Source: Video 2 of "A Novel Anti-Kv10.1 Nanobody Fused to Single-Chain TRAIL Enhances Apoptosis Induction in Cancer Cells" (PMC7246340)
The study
The authors fuse antibody fragments against the potassium channel Kv10.1 (the single-chain antibody scFv62 or the nanobody VHH-D9) to single-chain TRAIL, a death-receptor ligand, and test the fusions on cancer cells grown flat or as spheroids.

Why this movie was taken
It is one of a set of live-imaging movies of spheroids, untreated or given a fusion protein. The file number matches a list entry for Capan-1 cells alone with 3 ng/ml scFv62-scTRAIL, but the red signal from the first frame fits the co-culture movies (list numbers 4 to 6): human pancreatic cancer Capan-1 cells mixed with human RLT-PSC stellate cells. Which treatment is shown (none, 3 ng/ml scFv62-scTRAIL or 3 ng/ml VHH-D9-scTRAIL) is unsure. Red is mCherry in stellate cells; green is a caspase-3/7 reporter that stains nuclear DNA after cleavage (apoptosis). Fusion treatments were given with cycloheximide. IncuCyte imaging, single panel, fluorescence over a grey transmitted-light image; printed clock day 0, 0:00 to day 1, 0:00, from onset of treatment. Scale bar 300 µm; field 1.70 x 1.27 mm.

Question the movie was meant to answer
Does caspase-3/7 signal change in the mixed spheroid over 24 h, when and where, and do the red cells change?

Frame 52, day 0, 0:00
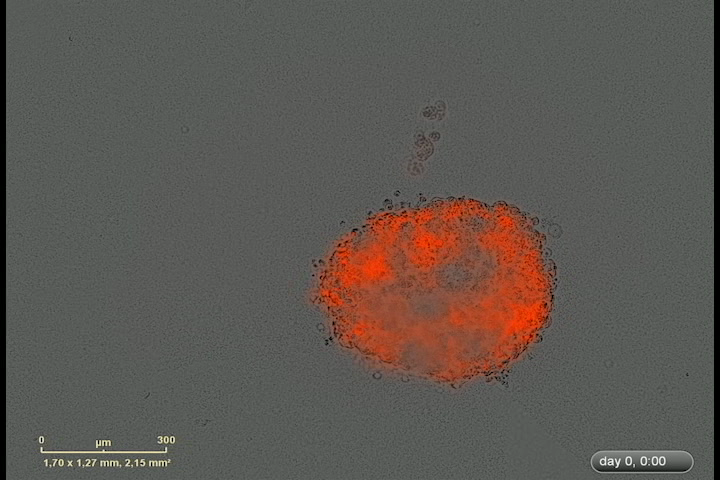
Pancreatic cancer cells and stellate cells, the fibroblast-like cells of the pancreatic stroma, have packed into one compact spheroid about 570 by 490 µm, a simple model of a tumour with its supporting tissue. The mCherry-expressing RLT-PSC cells run through most of it in dense patches, strong along much of the rim. The weaker areas between them are probably rich in unlabelled Capan-1 cells, although depth and focus also dim mCherry. Small round cells stud the edge and a few clusters lie apart, probably cells that never joined the aggregate.

The movie's title card names the treatment: 3 ng/ml VHH-D9-scTRAIL. Its nanobody should bind Kv10.1 on cells that display the channel and concentrate TRAIL there. TRAIL clusters death receptors DR4 and DR5, which recruit FADD and caspase-8; this activates caspase-3/7, directly or through mitochondria. Cycloheximide lowers inhibitors such as c-FLIP and so sensitises cells, as with an earlier scFv62-TRAIL fusion (PMC3179451). The experiment asks whether this pathway fires within 24 h, and in which cells.

At onset, I see no caspase-3/7 reporter signal and the margin is intact. The reporter channel is dark everywhere, even in the medium, so this frame does not show that the reporter is already working, and its silence is weak evidence for the absence of apoptosis.

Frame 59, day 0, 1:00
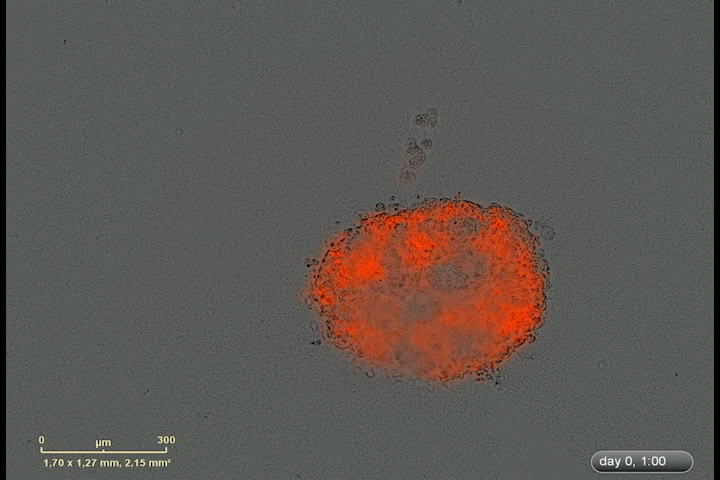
The mixed spheroid looks the same after its first hour: I see no caspase-3/7 reporter signal in the aggregate or in the loose clusters, and no wave of blebbing or shedding at the margin. The stellate cells keep the same patchy mCherry pattern and similar brightness, so they have neither rearranged nor lost their contents on a detectable scale.

This silence says little about caspases. The reporter channel is still dark even in the medium, so the reporter, and perhaps the fusion protein, may not have been added when this image was taken. Even with both present a delay would be expected: in other cells given TRAIL with cycloheximide, mitochondrial permeabilisation comes anywhere from 40 minutes to 8–12 hours later, differing from cell to cell (PMC4461398). The intact margin is therefore the firmer sign that the cells are healthy at this stage.

The spheroid may be a few percent shorter, perhaps from continuing compaction, but that is close to the uncertainty of its ragged edge. The loose clusters lie slightly nearer to it, probably through passive drift.

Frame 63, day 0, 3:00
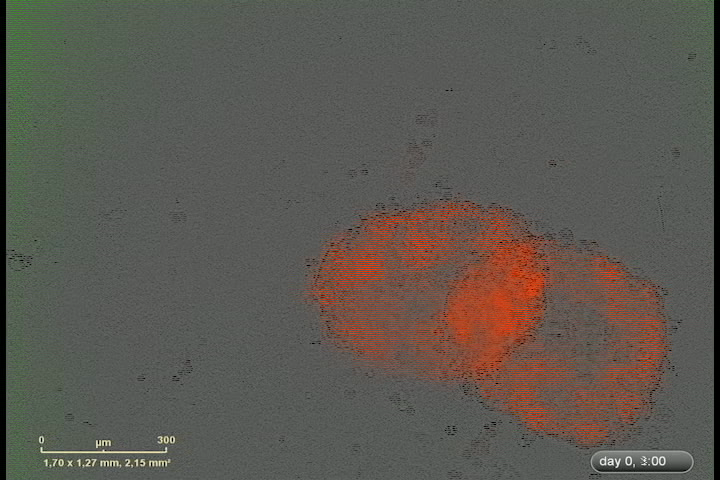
The spheroid has not split or budded: the two overlapping bodies are one intact spheroid caught at two positions, because this frame interleaves two time points, 1:00 and 3:00, as its doubled clock digit also shows. The aggregate as a whole shifted by roughly 330 µm within those two hours. Nothing suggests that its cells crawled that far together, so passive movement is the better reading. Loose cells are also scattered differently, which fits disturbance better than shedding.

The 2:00 image is missing, and a cell-free glow in the reporter channel now fills the far edge of the field for the first time. A skipped scan, a moved spheroid and new background together suggest that the plate was taken out and liquid added, probably carrying the reporter and perhaps the fusion protein. The co-culture given the scFv62 fusion shows the same three changes at the same time. If so, the cells' real exposure began between 1 and 3 h on this clock.

The stellate cells keep patchy mCherry at both positions. The brighter lens where the bodies overlap comes from the blending, so it does not show more stellate cells or mCherry. I see no clear nuclear caspase-3/7 signal in the spheroid, although the blending could hide a few weak nuclei.

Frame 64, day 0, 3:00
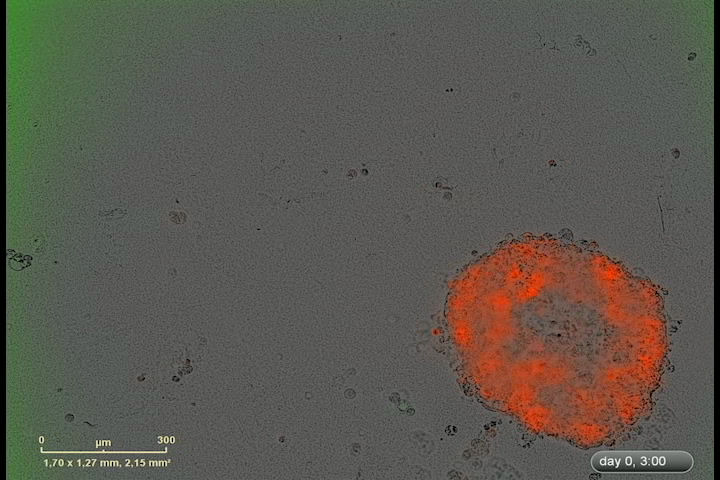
The spheroid is confirmed as one intact aggregate that has moved. It has probably also rolled or tilted, because its outline is now rounder, about 530 by 550 µm, and its mCherry pattern has changed along with the shift. The stellate cells now appear as a patchy ring around a granular, mCherry-poor centre. Cells are unlikely to have sorted this far within about two hours, so the ring more likely shows another face of the same mixture. The centre may be rich in Capan-1 cells, though depth and focus could also dim mCherry there; it is not evidence of stellate cell death.

The aggregate still shows no clear nuclear caspase-3/7 signal, and its cells hold together at a continuous margin. One small loose cluster beside it has a faint reporter tint, possibly an isolated dying cell but too weak to be sure. With reporter background now present in the medium, this is the first image in which a negative spheroid means much: at 3 h widespread apoptosis is not detectable, as expected if death receptors have been engaged only recently and executioner caspases have yet to fire.

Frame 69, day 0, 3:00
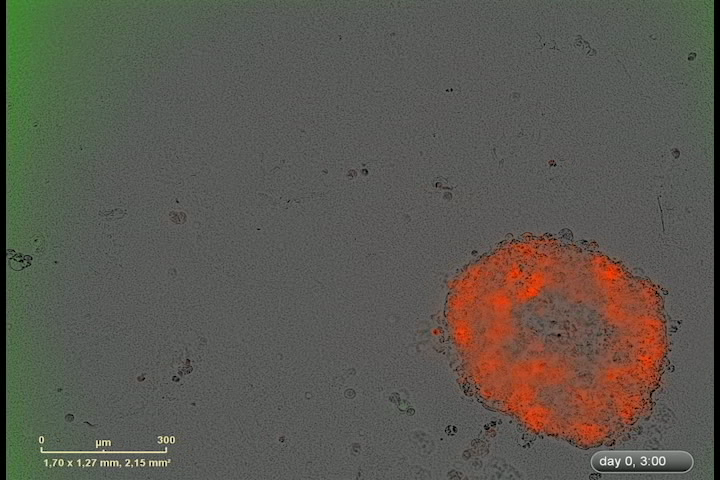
The spheroid shows no change here because no biological time has passed: the printed clock still reads 3:00, and every marginal cell, mCherry patch and loose cluster sits exactly where it did. This is the same exposure held on screen, so it cannot count as further evidence that the cells are stable or resisting death.

The 3 h reading therefore stands. The stellate cells keep their patchy mCherry ring around the mCherry-poor centre, the margin is continuous, and I see no clear nuclear caspase-3/7 signal in the aggregate. The faint reporter tint on the small loose cluster beside it is also still there, but seeing it again in the same exposure does not confirm a dying cell. Only a later time point can show whether that signal grows, or whether caspases begin to fire in the spheroid itself.

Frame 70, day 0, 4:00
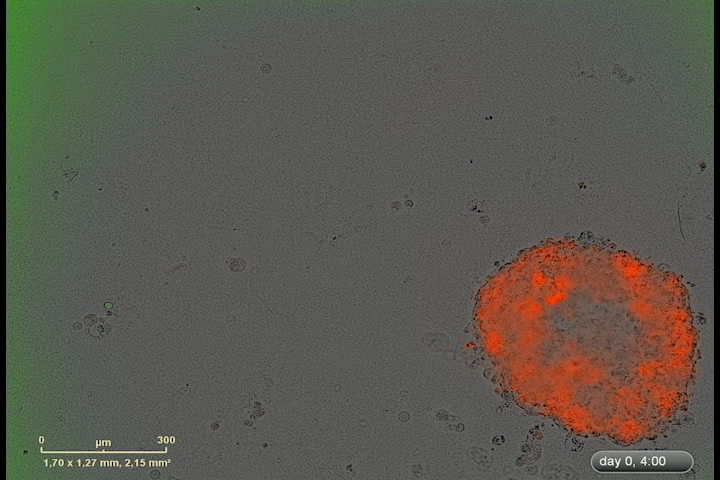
The spheroid's cells stay together and still show no clear nuclear caspase-3/7 signal at 4 h, so widespread apoptosis has not become detectable. The stellate cells keep the same mCherry landmarks around the pale centre. A few patches on its inner edge look tighter and brighter, which could be local rounding or contraction but fits a small focus change equally well. The retained pattern shows little cell sorting and no clear loss of mCherry.

One small round cell, beside a loose cluster far from the spheroid, now has distinct reporter signal. It is probably an isolated apoptotic cell, though it may have been positive earlier and hidden by the edge glow. The faint tint on the loose cluster noted at 3 h has not strengthened, so that candidate is now weaker.

The spheroid shifted about 70 µm without rolling again, and the loose cells moved the same general way, many of them farther. That points to passive drift in the medium, not migration.

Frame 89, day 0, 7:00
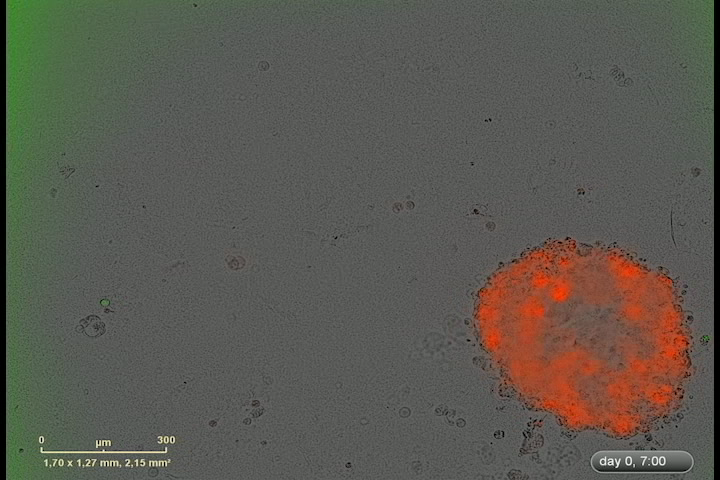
Apoptosis still appears only in isolated cells. A loose cell or tiny clump just outside the spheroid is first seen caspase-3/7 positive at 6 h and is brighter and speckled at 7 h, as expected if executioner caspases are cleaving more reporter and the nucleus is perhaps fragmenting. It lies at the very edge of the field, so it may have drifted in already positive. The distant positive cell keeps its signal. Two such cells could be background death or early responders, and the spheroid itself shows no clear nuclear signal.

The spheroid has narrowed by roughly 4% in mean diameter, with its margin unbroken. Gradual compaction is likely, perhaps from stellate-cell contractility and cell–cell adhesion, though slight tilt could contribute. The mCherry patches have become smoother and the pale centre hazier, which could reflect tighter packing or focus; they give no sign of stellate cell loss.

Far away, loosely grouped round cells, still separate lobes at 5 h, pack into a closer ball by 6 h and stay so at 7 h. Continued adhesion is one reading, although rotation of a floating group could look the same.

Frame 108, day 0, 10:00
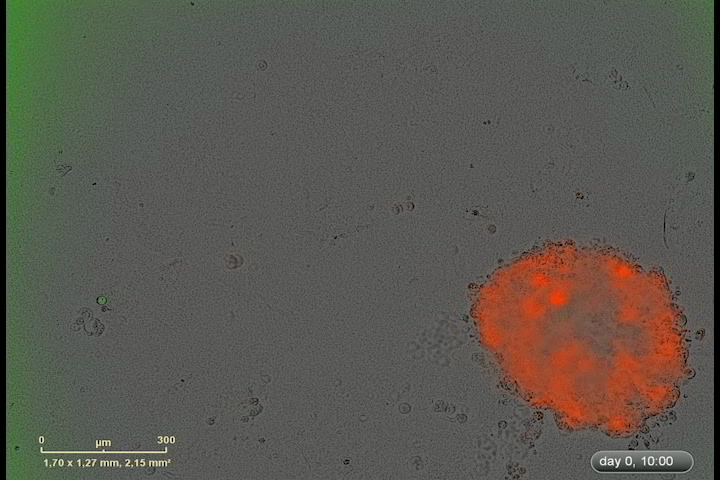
The spheroid still shows no clear wave of apoptosis at 10 h. A very faint reporter tint in the pale centre, beside a bright mCherry patch, is only a candidate early response.

The loose cell beside the spheroid dims from 8 h and has almost lost its reporter signal. A dying cell that fragments and leaks its DNA-bound dye could do this, though moving out of focus could too. The distant positive cell stays bright, so reporter signal can fade in one cell and last in another, and a count at any one time may miss earlier deaths.

Compaction continues more slowly, with the mean diameter down by another 2% or so. The untreated mixed spheroid also tightens gradually at this stage, so this is not a sign of treatment. More of the marginal cells, especially along the side nearest the fading cell, stand out as rounded, clear bulges, which could be blebbing, weaker adhesion or a focus change. The stellate cells keep their main mCherry patches, now more blurred, without clear loss.

The distant tight ball has loosened into separate round lobes by 9 h, so its cells' lasting adhesion is in doubt.

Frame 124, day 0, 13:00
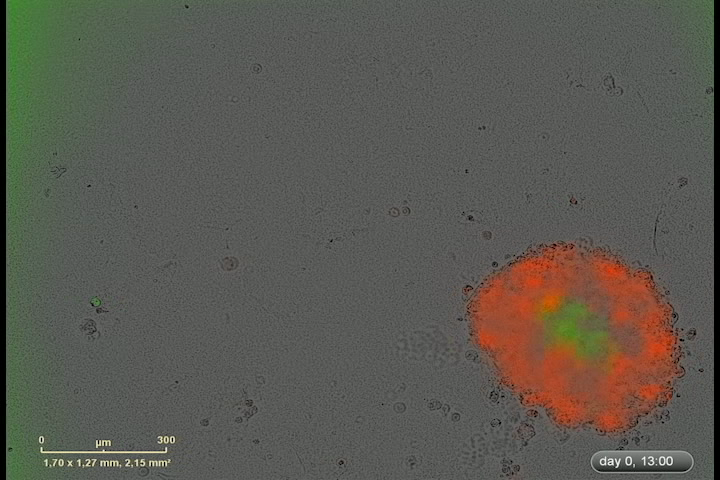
A patch of cells in the spheroid's centre has begun apoptosis: the faint reporter tint of 10 h was its start, and it spreads through part of the mCherry-poor area by 11 h, then brightens through 12 and 13 h to about 200 by 115 µm. Rising caspase-3/7 activity in many cells over about three hours fits a shared trigger after a long lag.

The dying cells are probably mainly Capan-1. Beside them, reporter now overlaps a bright mCherry patch, so stellate cells may be dying too, or positive cells may lie above or below them; blur prevents assigning nuclei.

The rim stays clearly negative. The fusion diffusing inward should reach outer cells first, so a central start suggests local sensitivity, although seen in projection "central" need not mean deep. The untreated mixed spheroid also shows a first faint central signal at about 9–11 h, but far weaker at 13 h. Core stress may therefore set the place, and TRAIL with cycloheximide add to its strength. In other cancer spheroids, starved or hypoxic central cells raise TRAIL receptor 2 and become hypersensitive to TRAIL (PMC7560834).

The spheroid stays intact and shrinks by only about 2%, with mCherry largely retained. The distant lobes tightened again by 11 h.

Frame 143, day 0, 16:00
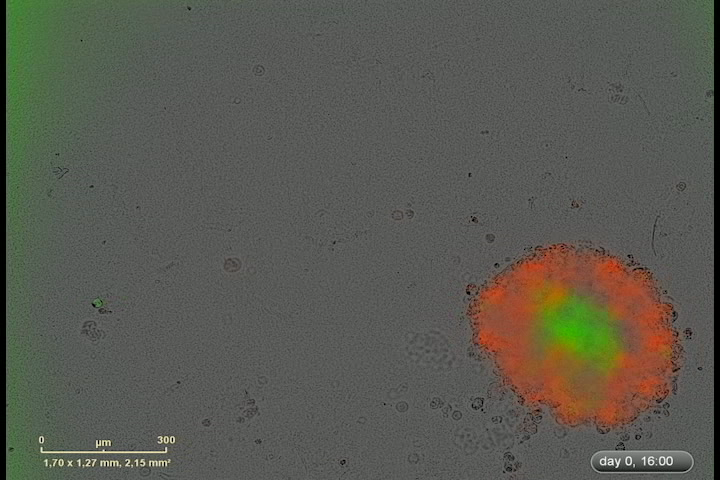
Apoptosis is intensifying in the spheroid's centre and starting elsewhere. The caspase-3/7 patch brightens at each hourly time point and grows to roughly 250 by 150 µm, so more cells are probably activating caspases while those already committed cleave more reporter. It brightens and widens together, so the central patch alone cannot separate independent threshold crossing from local spread. The new sites argue for the former: from about 14 h a fainter second zone appears between the centre and the lower margin, spreading through a mCherry-poor area by 16 h, and a small marginal focus, also faint at 14 h, is clear by 15 h and persists. The rim is no longer entirely negative.

The mCherry patch beside the centre dulls as reporter overlap grows, and several rim patches soften. Stellate cells may be leaking mCherry as they die, or making less under cycloheximide, but the overlay shares brightness between the two markers, so rising reporter hides mCherry where they coincide. Focus change could contribute too.

The spheroid holds together and shrinks by only a few percent, so death has not yet broken it apart.

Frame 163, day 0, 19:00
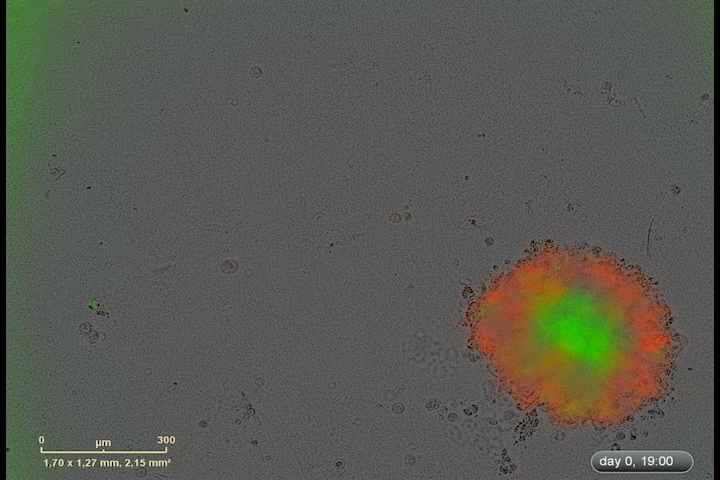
Apoptosis is becoming more widespread in the spheroid. The central caspase-3/7 patch brightens again and widens mainly across its short axis, to roughly 260 by 190 µm. The second zone strengthens and reaches close to the lower margin, and a weak tint now fills the mCherry-bearing area between the two and to one side of the centre. A new faint focus also emerges in the rim facing the distant positive cell, detectable by 17 h and persisting at 19 h. Separate sites still fit cells crossing their thresholds at different times, though blurred light from the bright core could exaggerate the filling-in.

Stellate cells show duller mCherry along the upper rim and in the patch beside the centre. Beside the centre this may be only reporter hiding mCherry in the overlay, but the reporter-poor rim dims too, so leakage, reduced synthesis or focus change is more plausible there. The untreated spheroid's rim hardly dims by this time. Some rim patches stay bright, and much of the rim lacks clear reporter signal.

The spheroid nearly keeps its size, yet its marginal cells look more granular and ragged, and dark clumps gather beside the lower edge. A round loose cell there shrinks into a dark, irregular body by 18 h without clear reporter signal, so caspase signal may miss some deaths.

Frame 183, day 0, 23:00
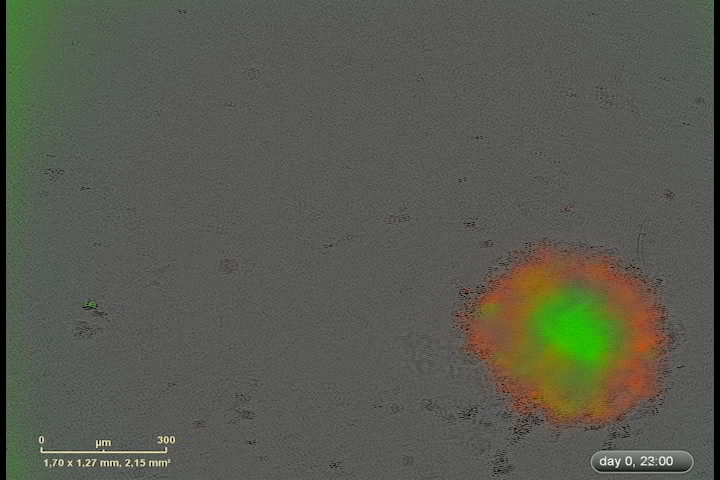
Apoptosis continues to build up in the spheroid, but more slowly and mainly by filling in. The central caspase-3/7 patch brightens and widens slightly through 22 h, then changes little; the display is saturated in its brightest part, so any further rise there would be hidden. Outside it, reporter strengthens in the second zone toward the lower margin and in the mCherry-bearing band beside the centre, and the positive share of the spheroid's projected area grows from about 40% to about 52%. The focus in the rim facing the distant positive cell, faint at 19 h, more than doubles in brightness by 23 h. A separate focus that strengthens in place fits local threshold crossing better than spread or blur from the core alone.

Stellate cells show further mCherry dulling along the upper rim, and where reporter overlaps it, partly because reporter hides mCherry there. The outermost layer still keeps mCherry with little clear reporter. Leakage, reduced synthesis and focus remain possible.

The mCherry-bearing body shrinks by about 3%, within an outer fringe of ragged cells that holds its extent, and the aggregate has not broken apart. Its comb-like edge here comes from two interleaved time points, so it is not new blebbing.

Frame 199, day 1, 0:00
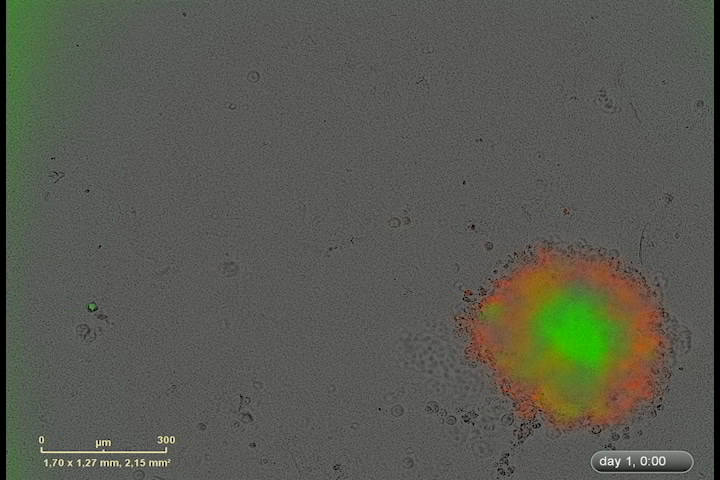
Apoptosis has nearly levelled off in the spheroid's last hour. The central caspase-3/7 patch holds its brightness, but the display is saturated there, so a plateau in its cells is likely rather than proven. The zone toward the lower margin strengthens only slightly, the positive share of the projected area creeps up to about 55%, and the focus in the rim persists, as does the distant positive cell.

The outermost stellate cells still keep mCherry, dimmer than at 10 h, and mostly lack clear reporter; just beneath them about a third of the layer is now positive. Many outer cells probably remain intact, though mCherry can outlast early caspase activation. Rounded cells and dark granules stud the margin, and a loose crowd of reporter-negative cells lies beside it. They suggest weakened adhesion or some shedding at the surface, but the aggregate holds together.

Over 24 h, then, caspase activation began centrally at about 10 h, rose fastest between 12 and 19 h and filled in unevenly. The untreated mixed spheroid of the same set ends with only a small, weak central signal, covering about 6% of its area, and a reporter-negative rim. VHH-D9-scTRAIL with cycloheximide therefore probably drives most of this death, on top of core stress that occurs without it; with one spheroid each, and no cycloheximide-only movie, this is not proof.

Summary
The spheroid combines Capan-1 cancer cells with mCherry-expressing stellate cells as a small tumour–stroma model. Its title card names 3 ng/ml VHH-D9-scTRAIL. The nanobody should hold TRAIL at Kv10.1-bearing cells, where death receptors activate caspase-8 and then caspase-3/7; cycloheximide lowers inhibitors such as c-FLIP.

The cells started as one compact aggregate. Between 1 and 3 h the aggregate moved about 330 µm and probably rolled, while reporter background appeared in the medium and the 2 h image is missing; liquid was probably added then, so earlier negative images mean little. It compacted gradually, while only isolated loose cells were caspase-positive. A faint central signal at 10 h became a definite apoptotic patch by 11–13 h, intensified until about 19 h and nearly levelled off by 24 h. A second zone and a small rim focus appeared from about 14 h, and another rim focus by 17 h. This uneven filling-in fits cells crossing death thresholds at different times. Stellate mCherry dulled, but the aggregate stayed together.

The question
Yes, caspase-3/7 signal rises strongly within 24 h. The spheroid is negative at 3 and 7 h, barely positive at 10 h and clearly positive in its centre at 13 h; by 24 h about 55% of its projected area is positive. The untreated mixed spheroid also starts centrally, at about 9–11 h, but reaches only about 6%; the scFv62-scTRAIL co-culture starts near 14 h and reaches about 35%. The treatment therefore probably drives most of the death here, on top of core stress. With one spheroid each, and no cycloheximide-only movie, TRAIL's own share and any difference between fusions stay unproven.

The mCherry-bearing body loses about 13% of its diameter between 5 and 24 h, against about 6% in the untreated spheroid. Part of the mCherry dulling arises because the overlay lets reporter hide mCherry. The outermost 30 µm, mostly without clear reporter, still dims by roughly a quarter from 10 h, against about 6% when untreated. Blur prevents deciding which cell type is dying, and dimming need not mean stellate death.

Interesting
1. Apoptosis begins centrally with or without the fusion, although an added ligand should meet outer cells first. In other cancer spheroids, oxygen or nutrient shortage raises TRAIL receptor 2 in central cells, which become hypersensitive (PMC7560834). Stress may choose the place and TRAIL the extent. I am confident of the projected pattern, not of depth or cause. Optical sections with hypoxia, receptor and cell-type markers, in treated, cycloheximide-only and untreated spheroids, would test this.

2. The spheroid stays cohesive for hours after widespread caspase activation: its outer fringe keeps its extent, about 480 µm, while the mCherry-bearing body tightens inside. Surviving rim cells, stellate contractility or matrix may hold dying cells in place. The retention is clear; the mechanism is a guess. Membrane-permeability dyes, matrix staining and dissociation with viability counts could test it, beside spheroids lacking stellate cells.

3. Single loose cells report death differently: one loses reporter within hours, another stays positive, and one shrinks without clear signal. Nuclear breakdown and caspase-independent death are possible, as is focus change; confidence is low. Faster imaging with annexin V, a permeability dye and a caspase inhibitor would separate these.

